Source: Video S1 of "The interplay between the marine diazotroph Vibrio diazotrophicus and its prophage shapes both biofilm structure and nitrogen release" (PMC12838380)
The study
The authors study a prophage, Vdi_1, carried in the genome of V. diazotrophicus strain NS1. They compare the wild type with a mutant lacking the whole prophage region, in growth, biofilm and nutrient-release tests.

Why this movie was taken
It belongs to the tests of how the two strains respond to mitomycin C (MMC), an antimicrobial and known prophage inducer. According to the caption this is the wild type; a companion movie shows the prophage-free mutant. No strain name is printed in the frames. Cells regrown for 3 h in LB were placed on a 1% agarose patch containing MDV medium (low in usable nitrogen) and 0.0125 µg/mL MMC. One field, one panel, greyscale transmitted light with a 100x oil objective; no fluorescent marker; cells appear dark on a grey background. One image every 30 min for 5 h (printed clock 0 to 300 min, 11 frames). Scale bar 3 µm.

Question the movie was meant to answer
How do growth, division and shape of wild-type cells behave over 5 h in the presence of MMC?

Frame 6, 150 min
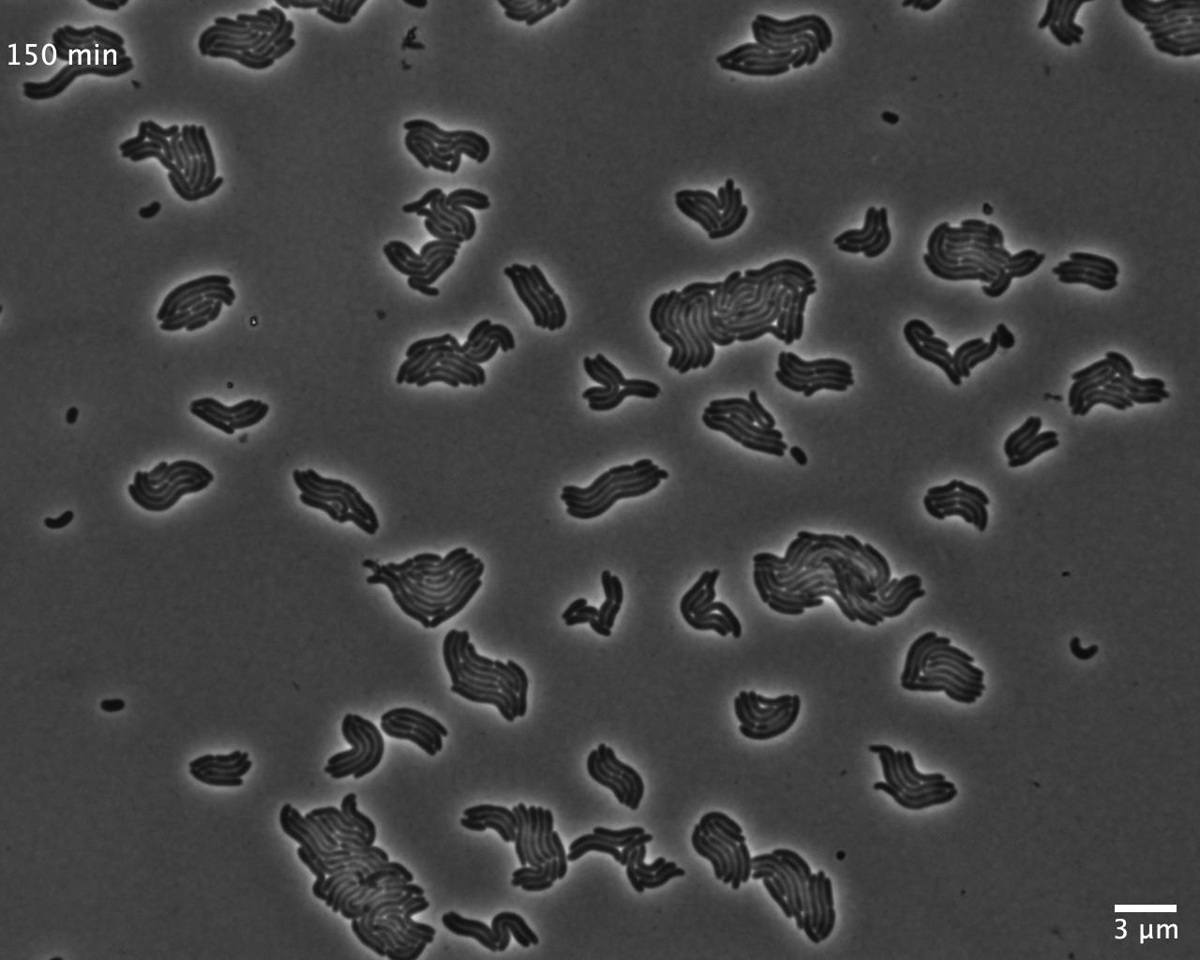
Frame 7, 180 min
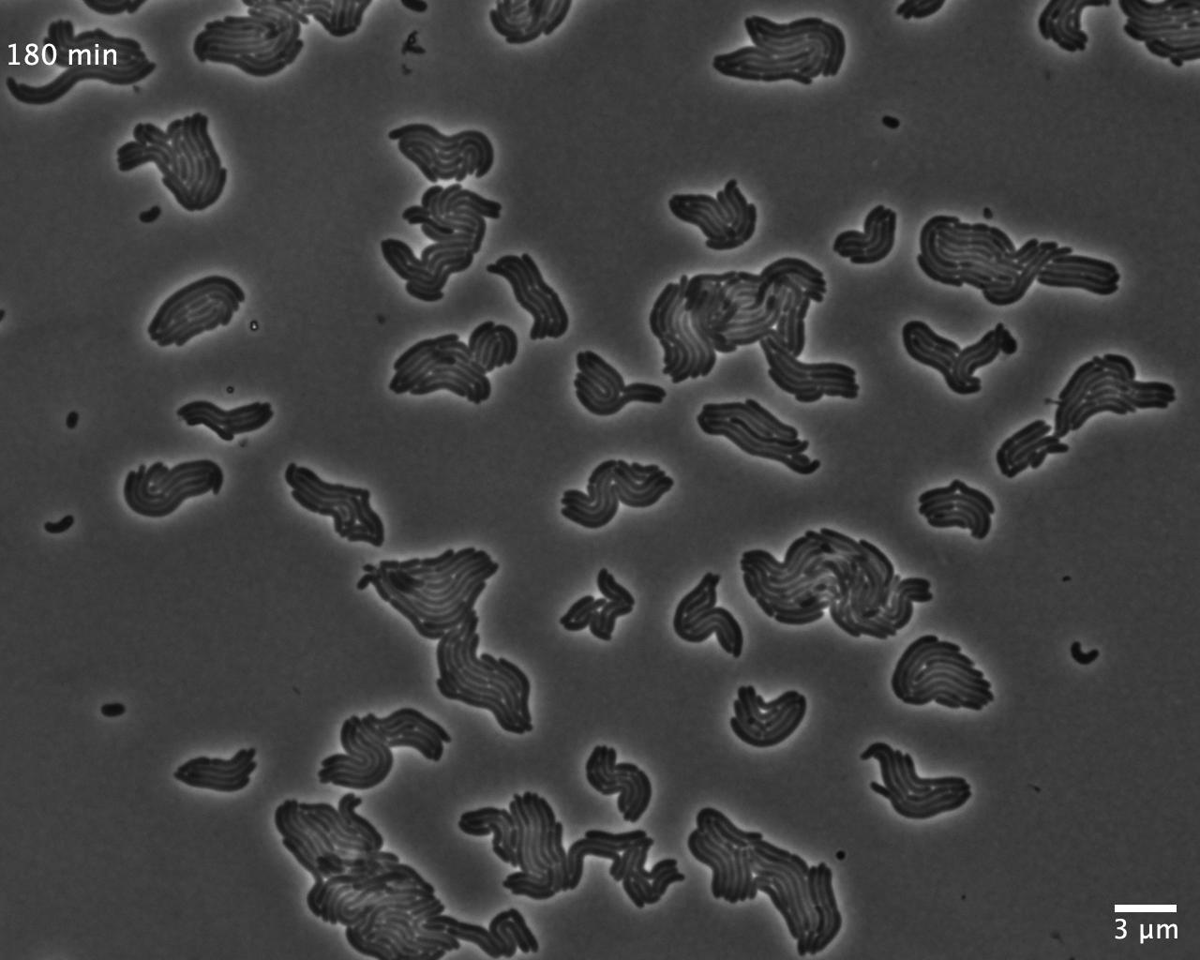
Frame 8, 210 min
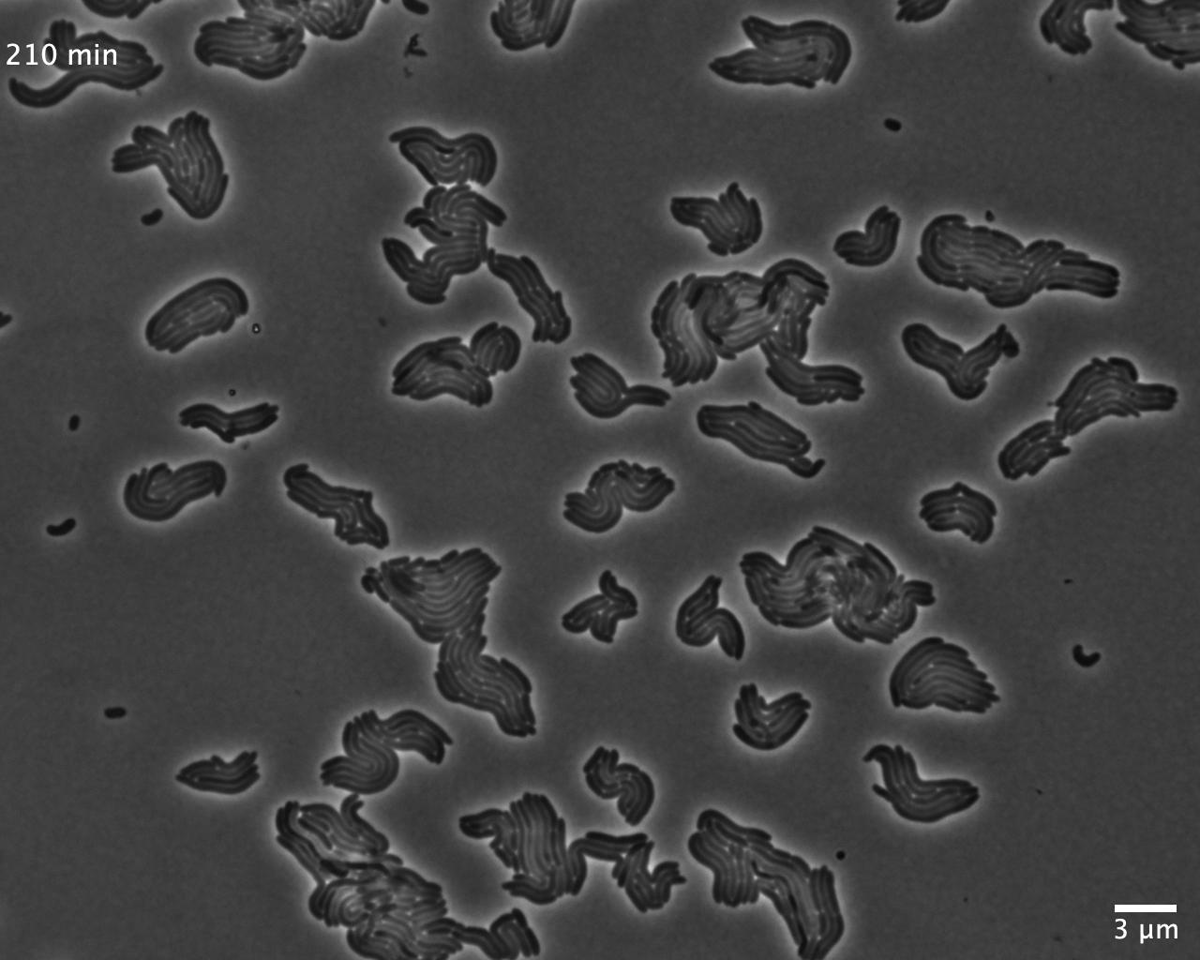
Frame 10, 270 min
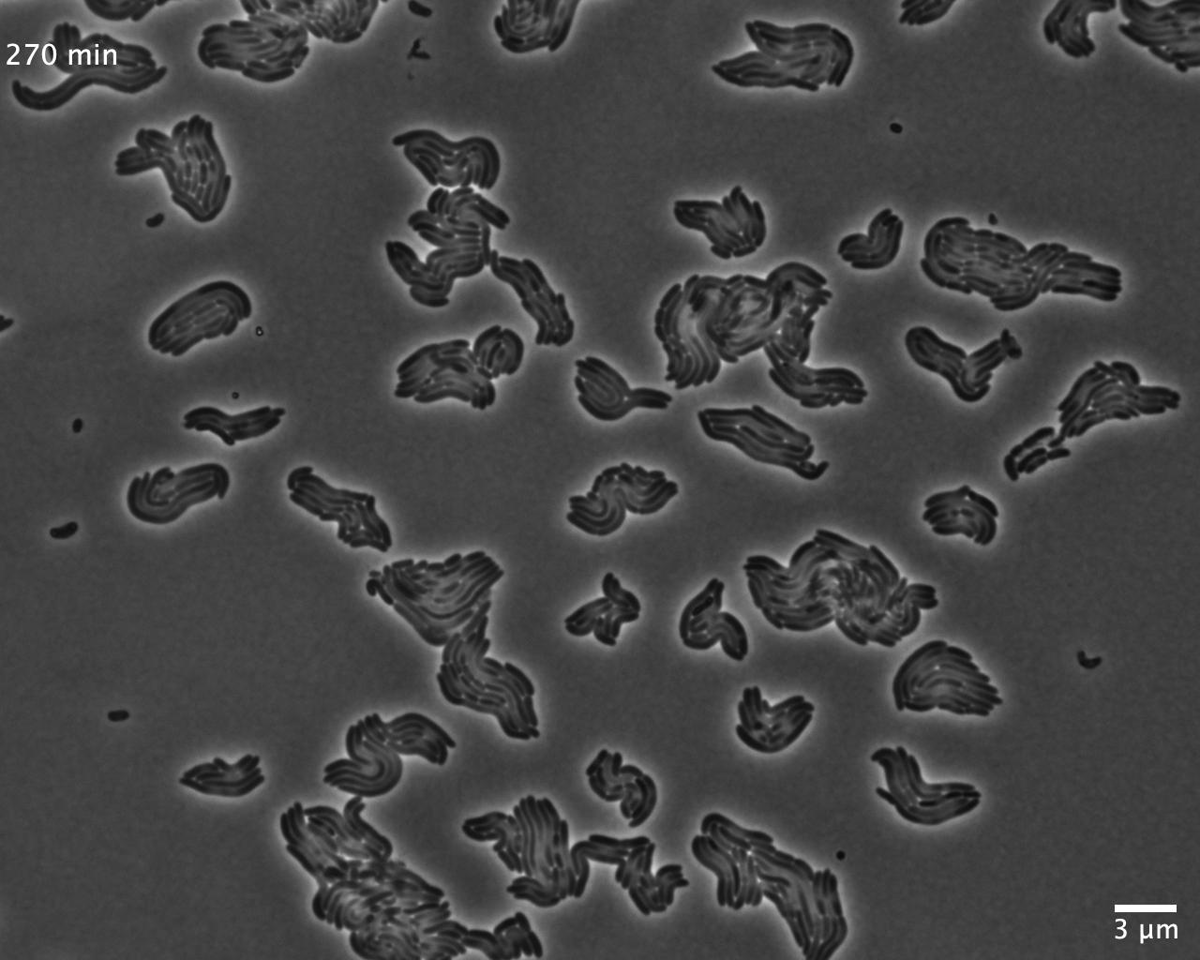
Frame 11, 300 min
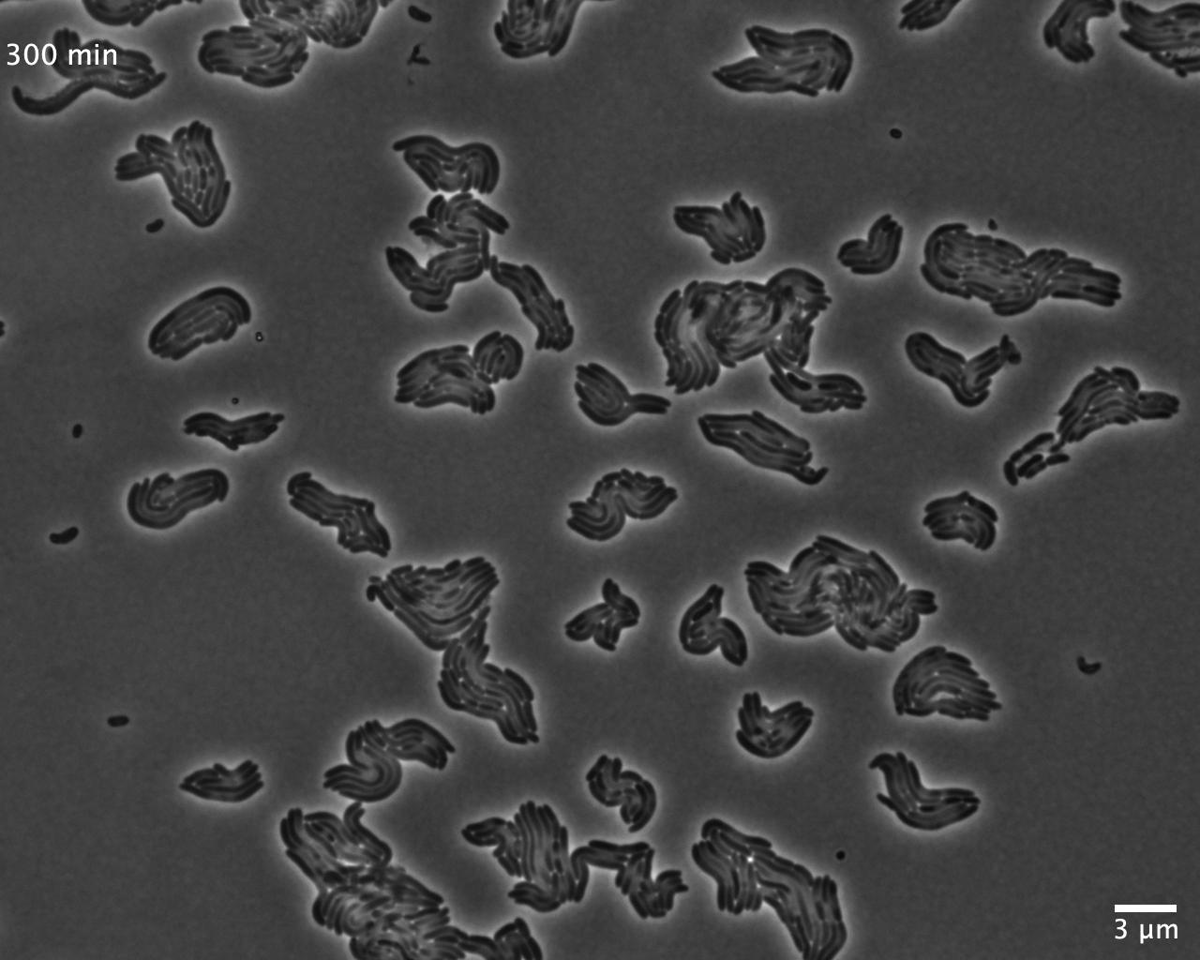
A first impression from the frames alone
Cells are lost one by one inside colonies, while immediate neighbours stay dark and intact. Frames: from 210 min rod-wide pale lanes and patches appear among dark rods, and some gaps widen by 300 min; most edge cells persist. The loss is staggered and does not spread from one focus. Inference: if this is phage lysis, it is rare and does not infect neighbours, as expected when siblings are immune lysogens; if it is drug death or starvation, interior bias would suggest local conditions. Contrast alone cannot separate these, and the mutant also has some late pale patches.

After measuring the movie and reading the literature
Single cells vanish in colonies, prophage or not
In colonies given a low dose of mitomycin C, individual rod cells turn pale or vanish while touching neighbours stay dark, but this also happens in the strain without the prophage, so the movie cannot show that the phage kills them or that neighbours are immune.

What fails first. The tests that would name a cause (membrane dye, phage late-gene reporter, drug-free pad, replicate fields) do not exist here. My automated maps also do not isolate the wild-type losses: darkening exceeds brightening in every interval, and a void detector missed losses plain in the mutant. Wild-type counts are therefore by eye and unblinded.

What is seen. Wild-type colonies grow until about 210 min and then nearly stop. From 210-240 min individual rods fade or disappear while rods touching them stay dark. In one bent tail, lanes become a flat grey patch, then granular debris, then a gap beside a surviving rod. In the fan colony, continuous lanes become scattered short rods. About 20 of 48 wild-type crops, or 17 distinct sites, show at least one loss, so it is not rare. Isolated non-growing cells stay sharp and dark, which excludes gross defocus for the clear cases; faint pale lanes may be optical.

Where. Brightened patches lie deeper in colonies than chance in both strains, though phase shade-off could favour that. Clustering is inconsistent in wild type: significant at one threshold, absent at the other. The claim that loss does not spread from a focus is thus unproven.

The decisive comparison. The prophage-free mutant loses rods beside intact ones in 9 of 27 colonies, mostly between 270 and 300 min, with debris and empty holes. Here the map agrees: 2.35% of area brightens strongly against 0.44% that darkens. Neighbour sparing therefore cannot be read as lysogen immunity. The first reader's own caution, that contrast cannot separate causes, was right.

Best account. Mitomycin C, perhaps with starvation, kills cells one at a time in both strains, and Vdi_1 probably adds earlier lysis in wild type. The mechanism is inferred. The apparent wild-type excess is not a rate, because growth differs and mutant blacks are clipped.

In print. The paper infers lysis from OD and cites the movies only for elongation and shape. Its figures show MMC lowering mutant OD and raising mutant carbon and urea release. Nearest known is V. natriegens, where most prophage-free cells stayed intact; B. cenocepacia without phage endolysins still dies under MMC. What remains new is small: phage-independent single-cell loss in one field of one mutant. Its use is as a caution that these movies alone do not show prophage-specific cell loss.

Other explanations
1. Vdi_1 lysis with immune lysogen siblings. For: earlier visible loss in wild type; MMC induces excision (Fig 3C); added phage does not lower wild-type biomass (Fig 4B). Against as sole cause: the mutant has no Vdi_1 and shows the same pattern in 9 of 27 colonies. Neighbour sparing is not evidence of immunity. Needs a late-gene reporter (cannot be run). About 20% as sole cause; about 60% as contributor.
2. Starvation or crowding on low-nitrogen MDV. For: losses follow growth arrest; brightened patches lie deeper than chance in both strains. Against: some losses reach margins and small groups. Needs a drug-free pad (none exists). About 25% as main driver.
3. Optical: shade-off, new septa, overlapping layers, slight refocus. For: wild-type darkening exceeds brightening; slight sharpening by 300 min; interior bias is what shade-off would favour. Against: debris, whole-rod voids, stable reference cells. About 10% for the clear sequences, higher for faint lanes.
4. Rods slid away. Against: outlines barely move and no extra rods appear beside the voids. About 5%.

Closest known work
Nearest: PMC6696956 (opened), V. natriegens and its prophage-free strain under MMC. Same: Vibrio, MMC, wild type vs prophage-free live imaging, capsid-reporter cells lyse. Differs: both strains elongate and most prophage-free cells stay intact even after osmotic shock; no position map in the passages read. Left as new: loss of single cells in a prophage-free Vibrio under low MMC on a pad, seen in 9 of 27 colonies of one field, cause untested.
PMC10710452 (passages opened): B. cenocepacia triple endolysin mutant lyses less under MMC but loses CFU comparably, with dead cells; parallel for MMC killing without phage endolysins.
PMC4834629 (passages opened): P. aeruginosa explosive lysis of single cells, MMC-induced, needs a pyocin-cluster endolysin; same single-cell pattern, but with dye and reporter.
PMC6968986 (passages opened): MMC filamentation in E. coli with and without prophages; no single-cell loss in the passages read.

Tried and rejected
Brightening/darkening maps: no net wild-type signal, so not used for wild-type counts; they agree with visible mutant losses in the last interval. Void fraction: fails on visible mutant losses, rejected. Focus check: gross defocus rejected. Permutation test: interior bias in both strains, clustering inconsistent, so the 'no focus of spread' part is left open. Strain-rate comparison rejected because of clipping and unequal growth. Several mutant crops in a check were misplaced; a check repeats them centred. Tests the claim needs but that cannot be run: membrane dye, late-gene reporter, drug-free pad, finer time steps, replicate fields, blinded counts.

